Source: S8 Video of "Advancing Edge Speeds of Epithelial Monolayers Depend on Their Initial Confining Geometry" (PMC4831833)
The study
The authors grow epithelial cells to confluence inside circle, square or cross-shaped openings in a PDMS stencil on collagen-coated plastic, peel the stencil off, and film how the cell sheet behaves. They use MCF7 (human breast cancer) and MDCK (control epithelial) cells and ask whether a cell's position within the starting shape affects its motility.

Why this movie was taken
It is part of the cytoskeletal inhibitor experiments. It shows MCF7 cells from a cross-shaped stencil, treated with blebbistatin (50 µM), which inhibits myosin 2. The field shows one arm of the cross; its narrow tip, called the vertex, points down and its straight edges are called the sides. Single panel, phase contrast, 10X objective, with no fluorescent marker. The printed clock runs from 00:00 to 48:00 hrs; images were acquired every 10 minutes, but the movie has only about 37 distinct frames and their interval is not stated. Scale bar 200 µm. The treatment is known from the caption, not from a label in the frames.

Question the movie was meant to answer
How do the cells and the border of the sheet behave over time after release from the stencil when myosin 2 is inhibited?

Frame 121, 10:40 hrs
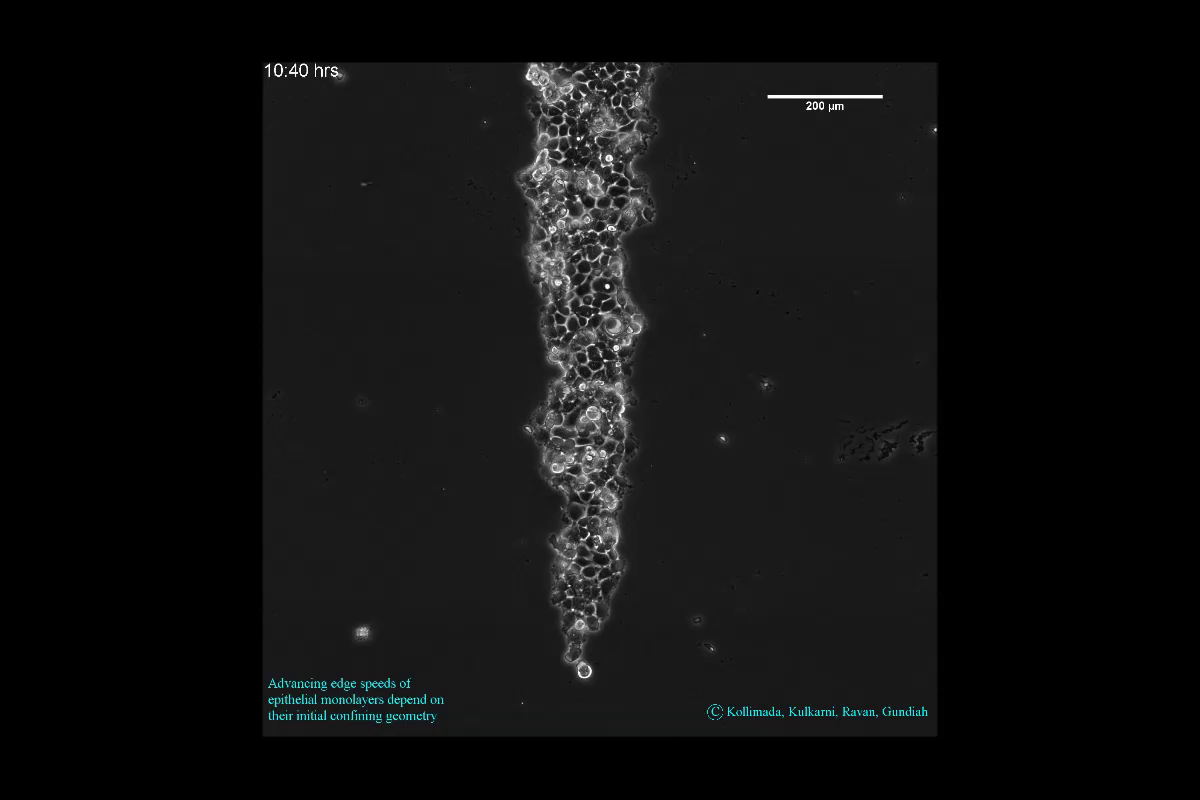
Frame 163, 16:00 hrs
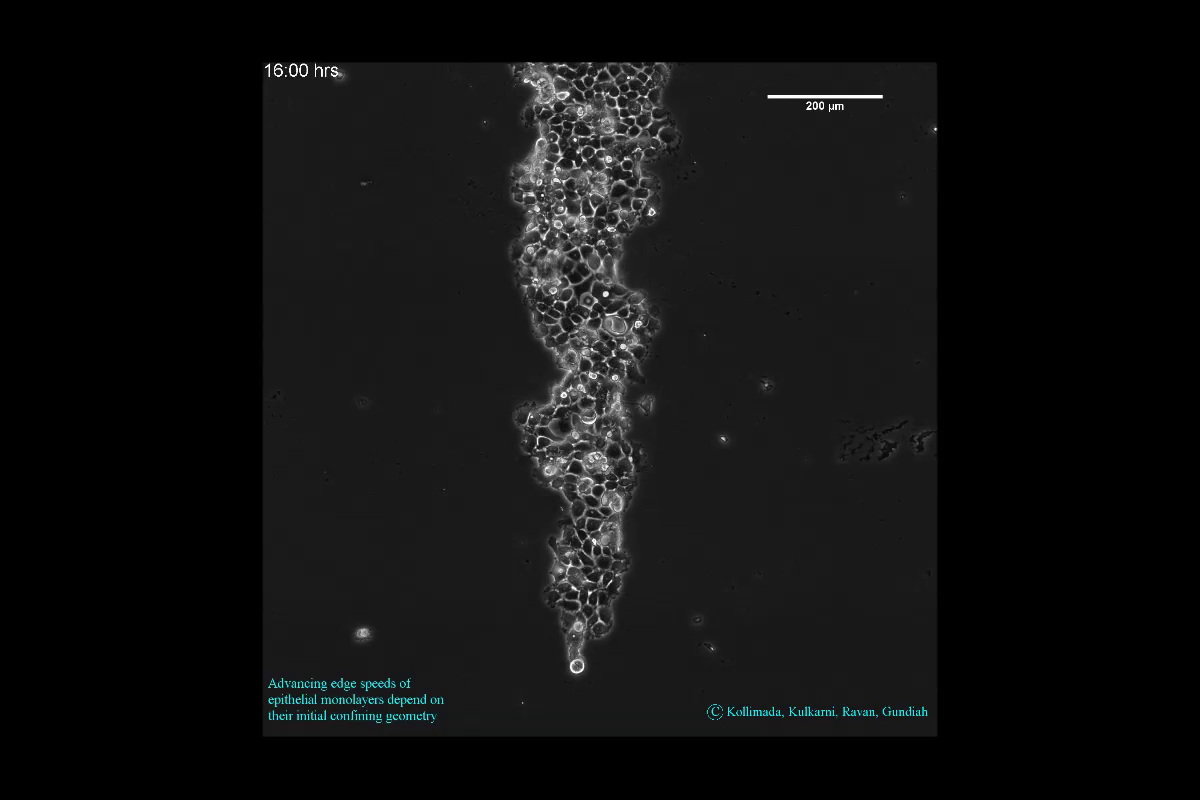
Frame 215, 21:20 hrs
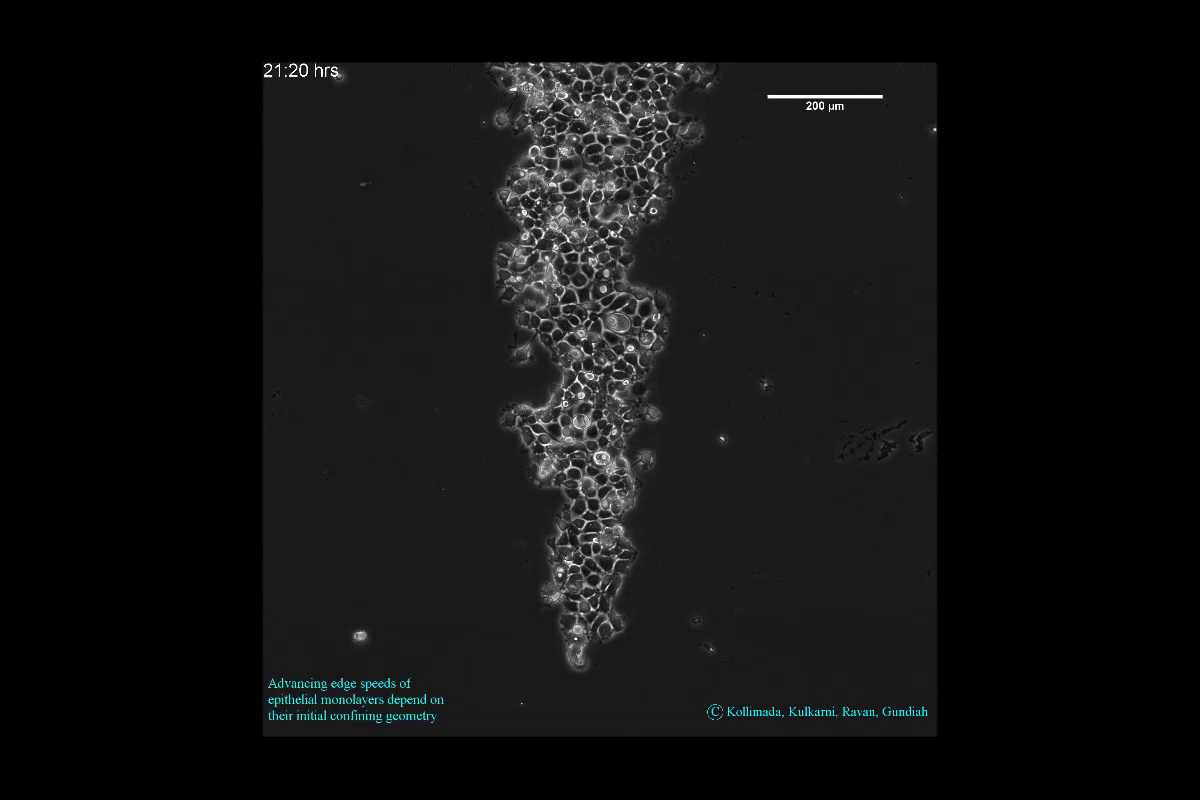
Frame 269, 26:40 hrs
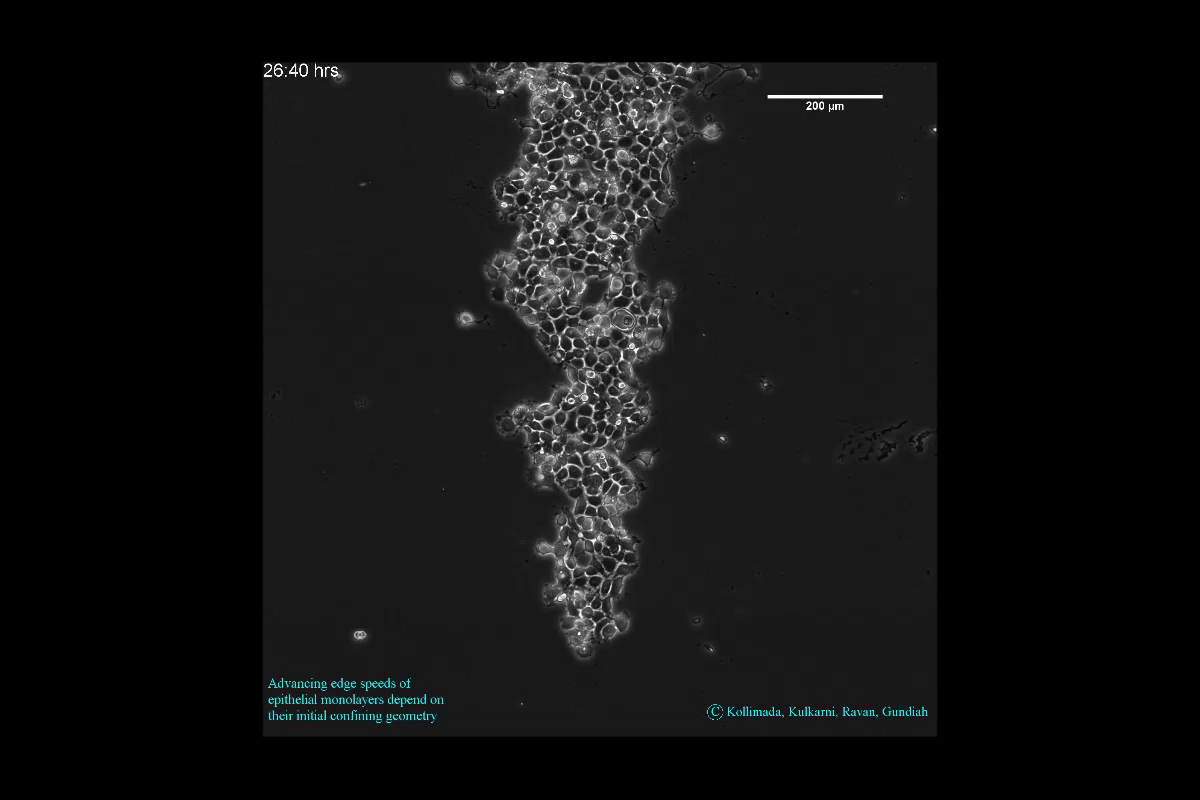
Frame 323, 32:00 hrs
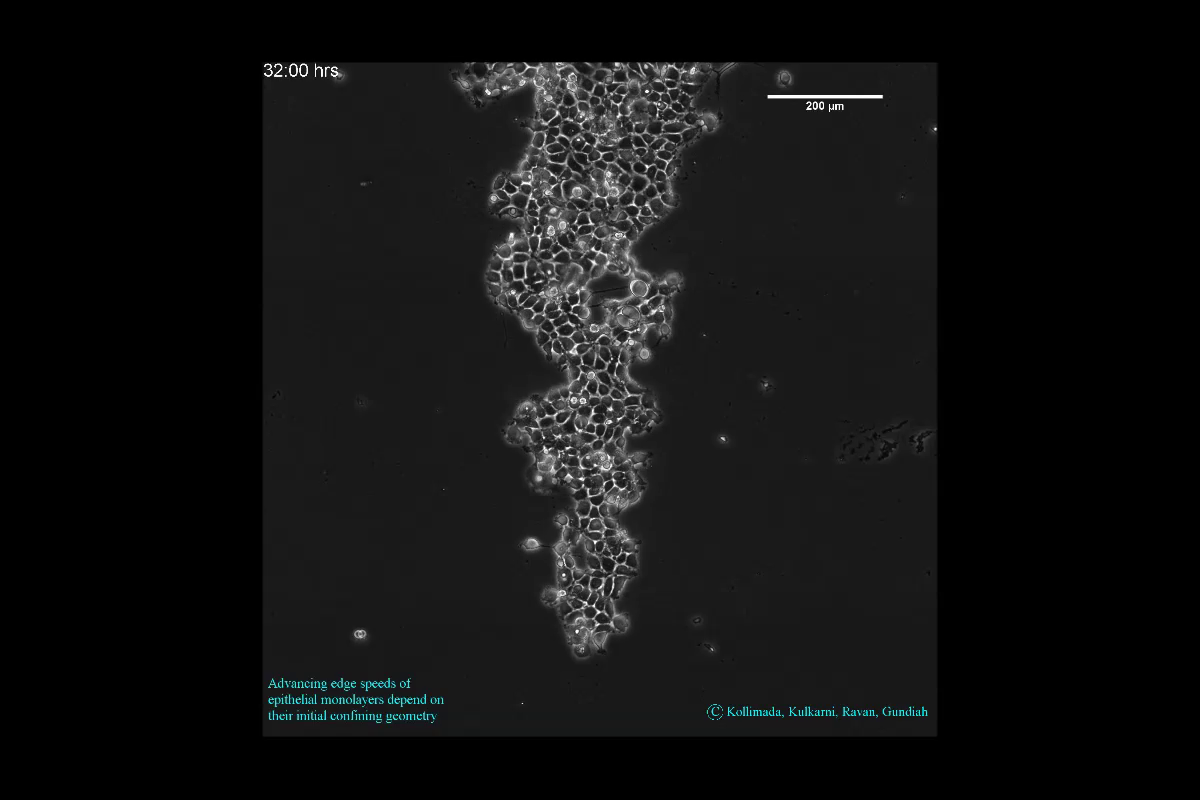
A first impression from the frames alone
A small refractile body appears to grow for about 30 h into a large smooth sphere beside the gap, then vanishes. Seen in frames: a compact bright spot stays at almost the same place in the flat layer from 05:20 to 16:00. It is slightly larger at 18:40 to 21:20 and a pale oval by 24:00 to 26:40. From 32:00 to 37:20 it is a smooth, bright-rimmed sphere roughly 30-35 µm across forming the gap's outer wall, and by 40:00 it is gone. The notes treat the sphere only as a swollen round cell that appears late. If it is one object, growth this slow does not fit mitotic rounding, which usually lasts about an hour. Inference: a fluid-filled vacuole, an intraepithelial lumen or blister, or a slowly swelling dying cell could have loosened its neighbours and seeded the gap. Linking the body between frames 2 h 40 min apart is the weak step.

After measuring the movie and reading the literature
A bubble slowly inflates inside one cancer cell
In one movie of a drug-treated sheet of breast cancer cells, a single tiny bright droplet appears within one cell's outline and enlarges over about 32 hours into a smooth sphere roughly 33 micrometres wide beside a gap in the sheet, then disappears; what it is made of was not tested, and the best guess is a fluid-filled pocket of a kind already named in this cell line.

The test that would settle identity, tracking at the original 10-minute interval, cannot be run: S8 contains 19 distinct images 2 h 40 min apart. No marker or optical section exists either, so composition, cause and mechanism are untested.

What is seen concerns one body in one movie. A cell-like outline is empty at 0 and 2.7 h. At 5.3 h a bright 4.9 µm spot sits at its centre. In 13 of 13 images to 37.3 h a body can be followed there: about 7, 9, 10, 11, 12, 14 and 16 µm by 24 h, then 19, 24, 28, 31 and 33 µm. It is gone at 40 h. The field is steady to half a pixel.

The weak join is 24.0 to 26.7 h. The measure changes there, and the one method covering both images shows no growth (19.8 then 19.1 µm). A separate ring fit reads only 14.1 µm at 26.7 h before rising to 31.7, and an early automatic measure was not monotonic. In favour of one body, a small companion travels with it through these steps, judged by eye.

Its look changes from solid bright, to a pale disc within a ring like a rounding host cell, to a smooth sphere with a bright rim. I read it as a fluid pocket inside one cell that came to fill it. The main rival is two steps: a vacuole, then a dying host that swells, and the stall at 24-27 h favours that rival somewhat. Mitosis is too brief, and entosis in MCF7 starts with a whole inner cell that shrinks.

The link to the hole is not established. The hole is first seen at 26.7 h, after the body had enlarged, but on the side where neighbours had turned grey and round.

A drug effect is not shown. Of five other movies opened, none gave the full growth. The search was insensitive, since the detector also lost the S8 body after 18.7 h. S1, with no drug stated, holds one bright body that stays 8-10 µm for about 31 h, though its contrast changes in the opposite direction.

The source paper mentions no vacuole, lumen or sphere in the passages read. Its two figures of this treatment show velocity maps and a 48 h stain. The nearest paper opened describes large apical vacuoles in MDCK cells and cites a 1993 report of them in MCF-7, which I could not open. What remains new is one long growth record of a probably known structure.

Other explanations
1) Two-step: a vacuole or dense body up to about 24 h, then its host rounds and swells as a dying cell, so the late sphere is the cell. About 25%. For: outline switches from disc to rim, measured size stalls at 24.0-26.7 h, growth is faster afterwards, and the gap opens then. Against: the inner disc seems continuous with the later sphere by eye. 2) Extracellular lumen or blister between cells or under the sheet. About 7%. For: round and clear. Against: starts at the centre of one outline, not at a junction. 3) Cell-in-cell (entosis) with an expanding vacuole. About 4%. Against: no full-size inner cell at the start; in PMC5624876 the inner cell starts full size and shrinks. The separate shelled body with a crescent fits this better. 4) Debris or drug aggregate, replaced by an unrelated rounding cell. About 3%. Against: near-unbroken position and a companion that moves with it; not excluded without 10-minute images. Blebbistatin aggregates above 10 µM are reported (abstract of PMC4886532). 5) Mitotic rounding. About 1%: the large round form is present in 3 consecutive images over 5 h 20 min. Focus, drift and splicing are unlikely: debris is steady and neighbours stay sharp.

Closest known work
Nearest opened: PMC13547361 (passages). It describes vacuolar apical compartments in MDCK, micrometre-size intracellular vacuoles that fuse to start a lumen; inhibiting myosin-II altered lumen shape but did not block lumen formation. Same: large intracellular vacuole in an epithelial cell. Differs: MDCK, about 1-2 µm vacuoles in cysts, no 30-h inflation described in the passages read. Its reference 67 is the nearest by title, NOT opened: Vega-Salas et al. 1993, Differentiation 54:131, 'Vacuolar apical compartment (VAC) in breast carcinoma cell lines (MCF-7 and T47D): failure of the cell-cell regulated exocytosis mechanism of apical membrane'; its growth data are unknown to me. PMC5624876 (opened in passages): entosis in MCF7, 80 h time-lapse, stages of hours to over 24 h. Same: long-lived vacuole in MCF7. Differs: begins with a whole inner cell that shrinks. Abstracts only: PMC7587381 and PMC5199013 (drug-induced vacuolation in MCF-7), PMC3118192 and PMC6335761 (methuosis in glioblastoma cells), PMC4886532 (blebbistatin aggregates and toxicity). What is left as new: at most, one growth record of one body over about 32 h under a stated myosin inhibitor. The 1993 paper was not found by search.

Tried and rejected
Automatic steepest-edge radius failed at 21.3 and 29.3 h and fell from 35.1 to 33.3 µm before rising to 43.0; replaced by half-maximum and rim-to-rim measures, which change method at 24-26.7 h. Ring fit failed at 24.0 h and is low at 26.7 h. Gap area before 26.7 h caught outside background, not used. The compact-spot detector found no growing track in S5 and S4, but it also loses the S8 body after 18.7 h, so this absence is weak. A first S1 track began from a wrong coordinate and was discarded; the second followed one object. That S1 body turned from pale to bright, the opposite contrast change to S8, so the two may not be the same kind of object. S3 and S5 were inspected by eye: many small rimmed spheres, none followed through growth. S1 elapsed time is inferred from 186 image changes at the captioned 10 min.

